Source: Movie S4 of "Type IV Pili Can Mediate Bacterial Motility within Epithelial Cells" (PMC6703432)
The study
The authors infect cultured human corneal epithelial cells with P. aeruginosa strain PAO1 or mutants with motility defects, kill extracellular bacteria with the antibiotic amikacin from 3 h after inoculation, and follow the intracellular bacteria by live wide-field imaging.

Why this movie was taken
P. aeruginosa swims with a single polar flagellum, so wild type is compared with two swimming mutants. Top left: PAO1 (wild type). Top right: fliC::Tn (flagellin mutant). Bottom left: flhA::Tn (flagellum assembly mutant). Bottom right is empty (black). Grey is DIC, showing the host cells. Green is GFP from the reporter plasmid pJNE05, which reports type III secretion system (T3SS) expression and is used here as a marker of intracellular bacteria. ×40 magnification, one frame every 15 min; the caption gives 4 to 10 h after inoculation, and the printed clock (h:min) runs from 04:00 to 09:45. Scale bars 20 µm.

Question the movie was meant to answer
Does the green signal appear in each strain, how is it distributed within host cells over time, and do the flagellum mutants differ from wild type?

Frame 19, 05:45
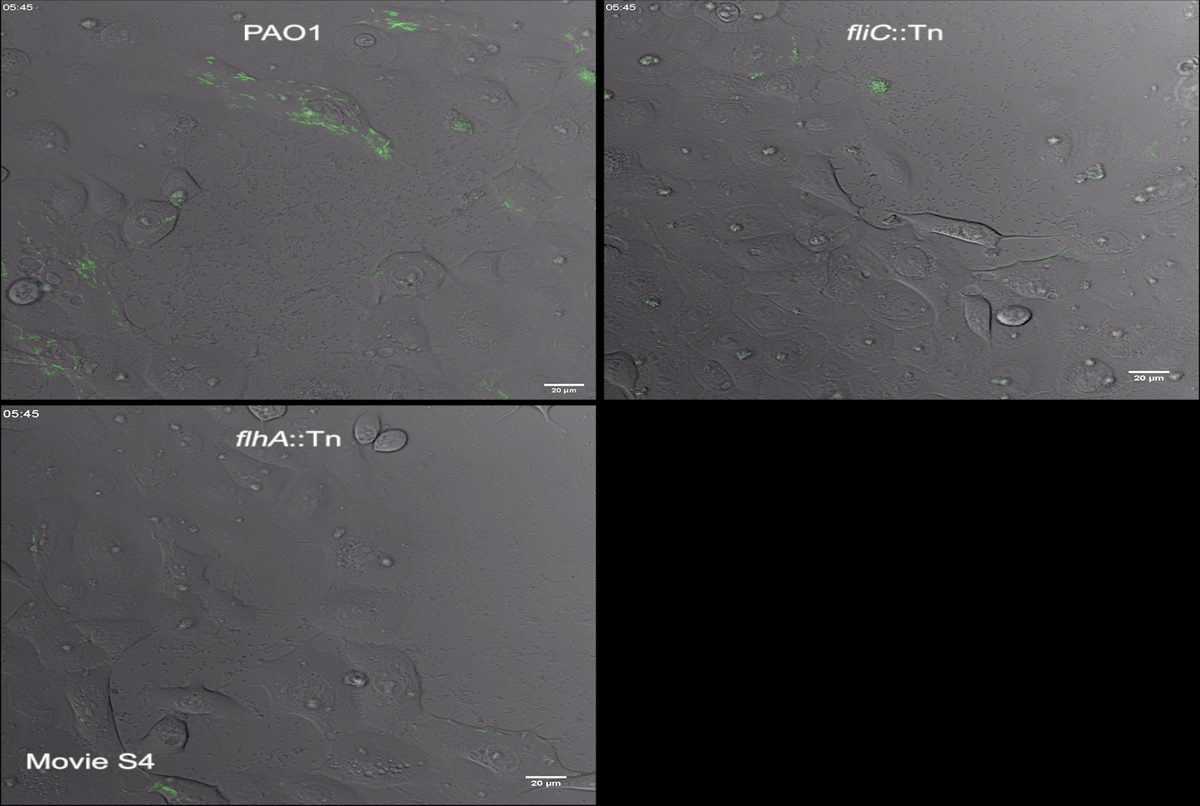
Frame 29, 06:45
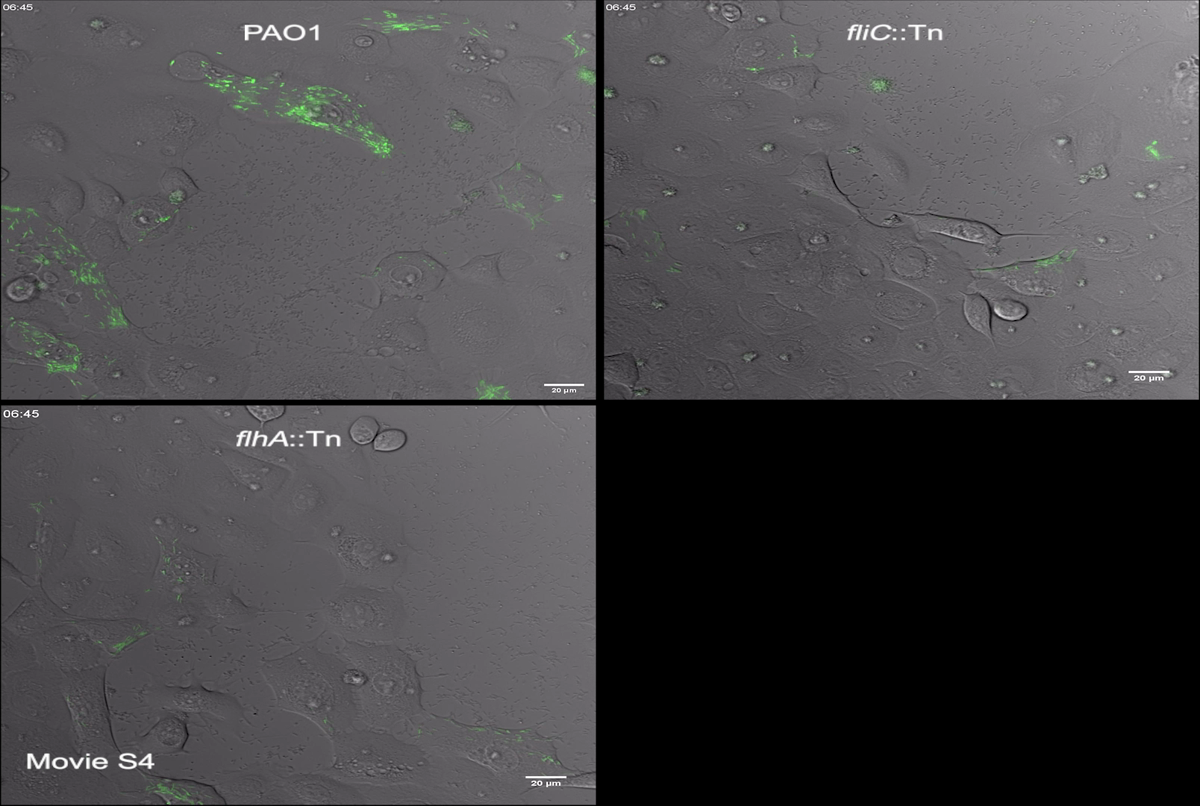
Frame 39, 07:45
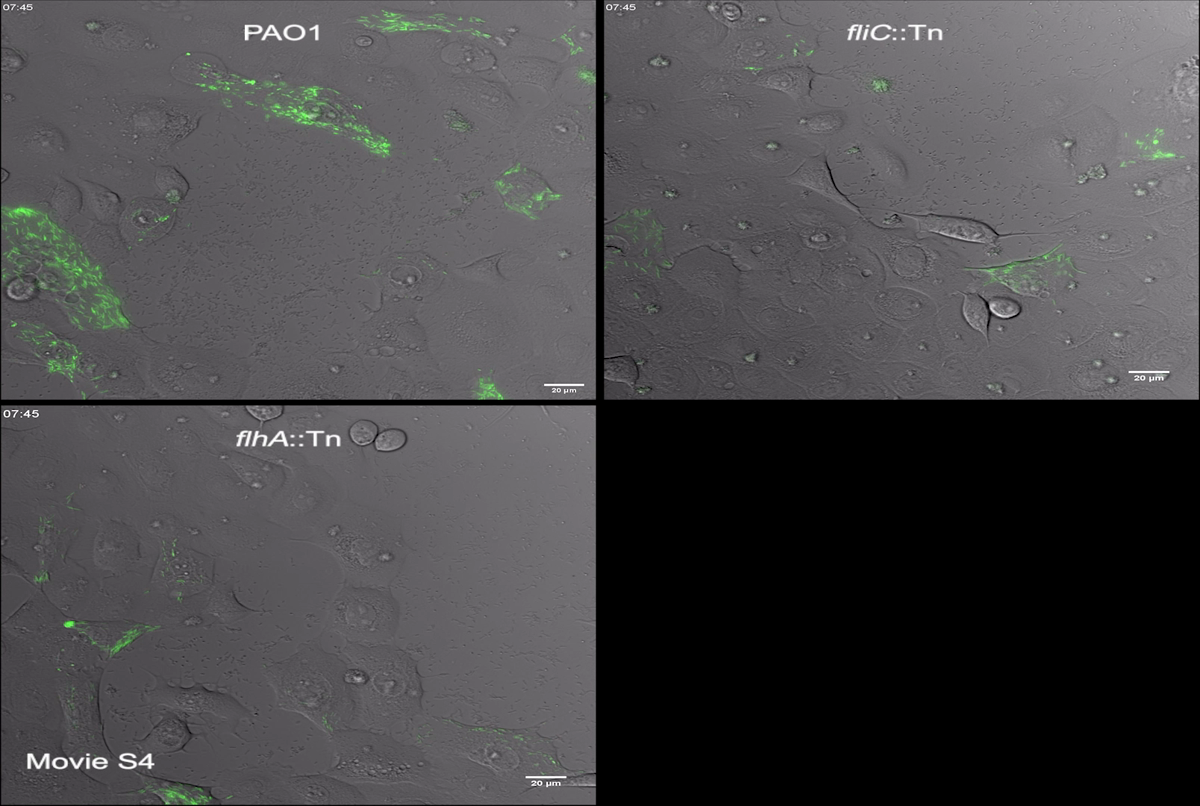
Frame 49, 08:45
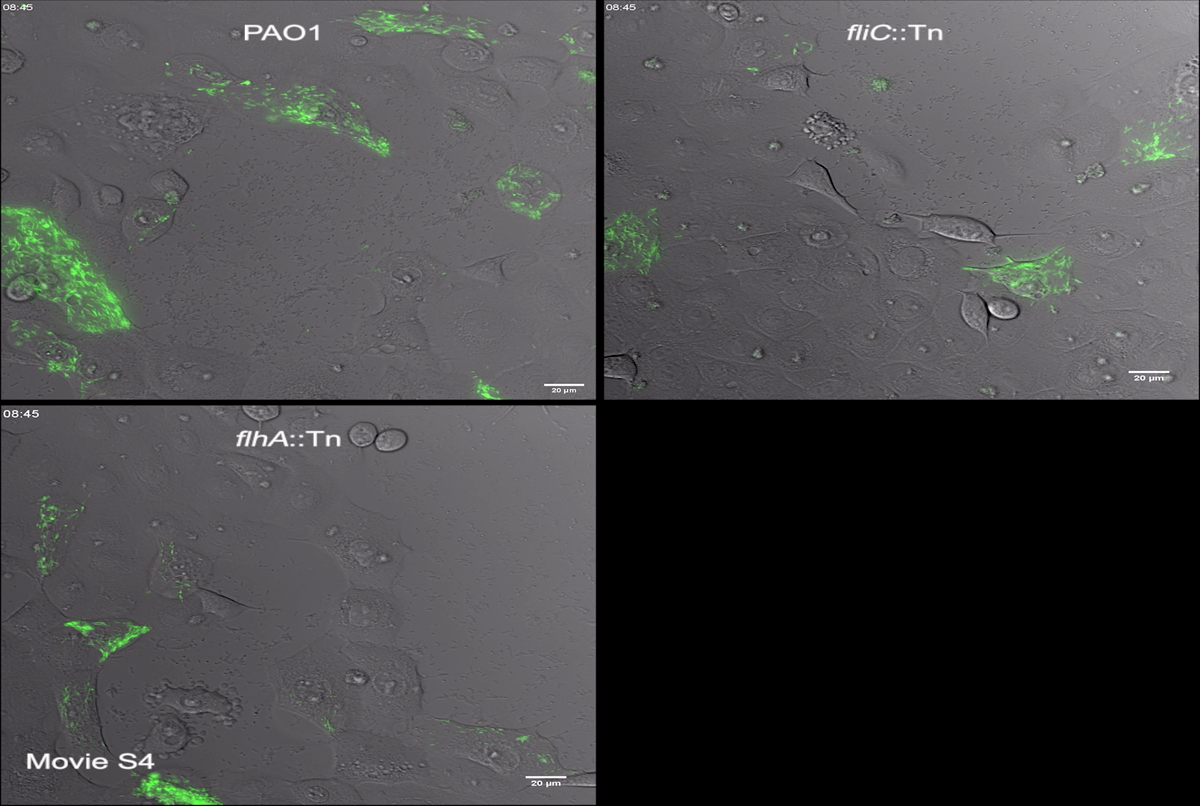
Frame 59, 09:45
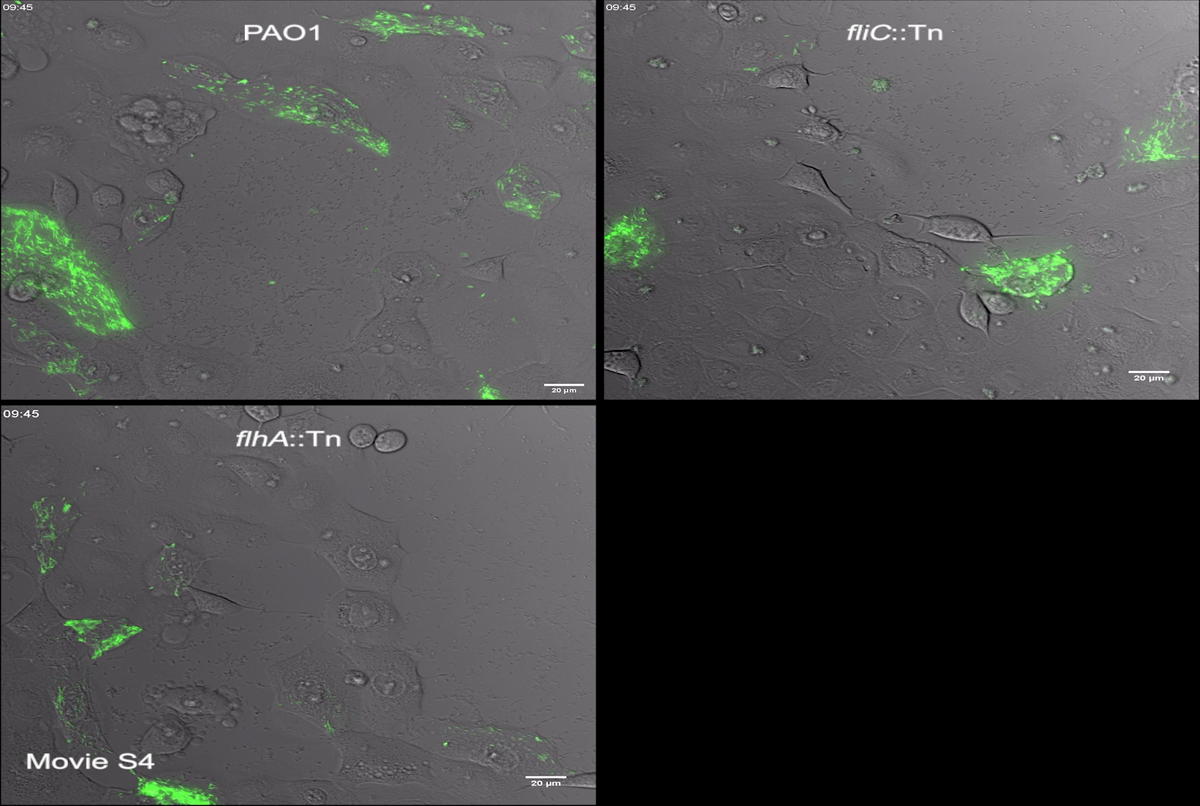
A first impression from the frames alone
Non-swimming bacteria first report as a compact patch, then break into scattered rods. Seen: from about 06:15 to 07:15 GFP here is a small, bright, tight patch, and from 07:30 to 08:00 it becomes separated rods over a larger part of the cell. Other hosts in the same movie show dispersed rods from the start. Established: vacuolar P. aeruginosa can escape into the cytoplasm with T3SS help. Inference: this may be an actual vacuole-to-cytosol transition in a mutant without flagellin, so release and dispersal would not need swimming. Twitching out of a cytosolic microcolony is an alternative.

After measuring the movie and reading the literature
One tight bacterial cluster spreads through its cell
In one infected human cell, a few Pseudomonas bacteria without flagellin stayed as a tight growing group for about an hour and a half and then spread through the cell; most hosts of pilus-bearing bacteria that we measured were scattered much earlier, and bacteria unable to crawl with pili never spread.

What cannot be tested comes first: there is no membrane marker, no fliC pil double mutant and no faster fliC series over this period. Compartment and cause are therefore inference.

The event itself is real, in one fliC::Tn host. Green appears at 05:30 as two or three faint rods in a chevron. The group stays put, brightens and grows; its radius of gyration is 2.4 µm at 05:45 and 3.4 µm at 07:00. It then opens to 5.4 µm at 07:30 and 8.7 µm at 08:00, with the farthest rod at 9.0 µm at 07:15 and 25.3 µm at 08:30. Drift is under 1 px at the transition.

The patch is resolvable rods from the start, and a tail projects from it before it opens. Late switch-on does not explain it alone: most new rods read 20-56 where the previous frame read 0-9, although the dimmest leave room for some.

How unusual is the hold? At matched area, compactness relative to a solid disc (1 = solid) is 1.15 here, 1.15-1.29 in 4 of 4 pil mutant hosts, and 1.59-8.43 in the other 24 pilus-bearing hosts scored. So the sustained hold followed by spread is 1 of 25. This went against my first reading that wild type does the same: a PAO1 host and two flhA hosts begin small, but spread at much smaller size. One PAO1 host cut by the panel edge stayed compact and did not spread. The measure also falls back to 1.1 at the end in the fliC host, when the cell has filled.

The pil mutants matter for the vacuole idea. They look the same as this patch and are cytosolic by electron microscopy, so tightness does not show a vacuole. Published vacuolar bacteria are T3SS-off and circular in outline; this group is T3SS-on and angular. I favour a cytosolic microcolony that later twitches apart (about 60%). Since the hold is exceptional and ends quickly, release from confinement keeps about 25%.

That spread needs no flagellin is the paper's own conclusion (Fig 1B). Kroken 2022, the nearest other paper opened, reports cytoplasmic entry then spreading in wild type. What is left is a single cell with a long compact stage, which the text, figures and supplements examined do not describe. It is worth a marker experiment; it is not a demonstrated switch.

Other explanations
1. Release from a vacuole or other confinement at about 07:15-07:30: about 25%. For: the hold is exceptional (1 of 25) and ends within 15-30 min; T3SS is required for escape; a delay between T3SS expression and function is proposed. Against: reporter on for more than 1.5 h before release, whereas published vacuolar bacteria are T3SS-off with circular merged signal; angular group, tail outside it before release; no ring in DIC. Untested without a marker.
2. Scattered rods already present that switched on later: about 8% as main cause. For: bacteria light up asynchronously. Against: patch needed about 1.5 h to rise from 14 to 110, while rods at new places read 20-56 where the previous frame read 0-9 at 07:30-07:45, and places change. Some of the early outliers are dim (19-23), which fits a contribution from this.
3. Host shape change, focus or drift: about 4%. Drift under 1 px at the transition and nearby DIC features steady.
4. Passive spread by growth: about 3%. Against: 4 of 4 pil mutant hosts reach similar areas at ratio 0.9-1.1.

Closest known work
Nearest: PMC6703432 (source; opened). Same: flagellin-free bacteria spread in the cytosol, pili are needed. Differs: no compact stage followed to its break-up.
PMC8853526 (Kroken 2022; opened, passages by keyword): cytoplasmic entry then spreading of PAO1 at 5 min intervals, and late T3SS induction followed by spreading. Same sequence, flagellated bacteria, no compactness measure in passages read.
PMC9765609 (Kumar 2022; opened, passages): T3SS-off bacteria in circular vacuoles, T3SS-on in cytosol. Argues against a vacuole here.
PMC12339937 (2025; opened, passages): vacuole-to-cytoplasm transition and a delay between T3SS expression and function; no dispersal of a fliC patch in passages read.
PMC5515259 (search result only): pili, microcolony and dispersal on surfaces.
Left as new: one host with a pil-mutant-like hold of about 1.5 h that then spreads, without flagellin.

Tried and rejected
Withdrawn after scoring more hosts: my first reading that wild type and flhA repeat the same hold. They start small, but at matched size their ratios are 2.1-2.8, not 1.15. Rejected: drift; late switch-on as sole cause; the claim that all other hosts start dispersed. Raw Rg and hull fill discriminate poorly because area grows. The ratio penalises elongated groups and returns to 1.1 when a host fills. Rod counts inside the patch are unreliable (overlap, clipping). A round bright focus left at the core could be a packed remnant or upright rods; not identified. S1 and complemented S3 panels not scored.

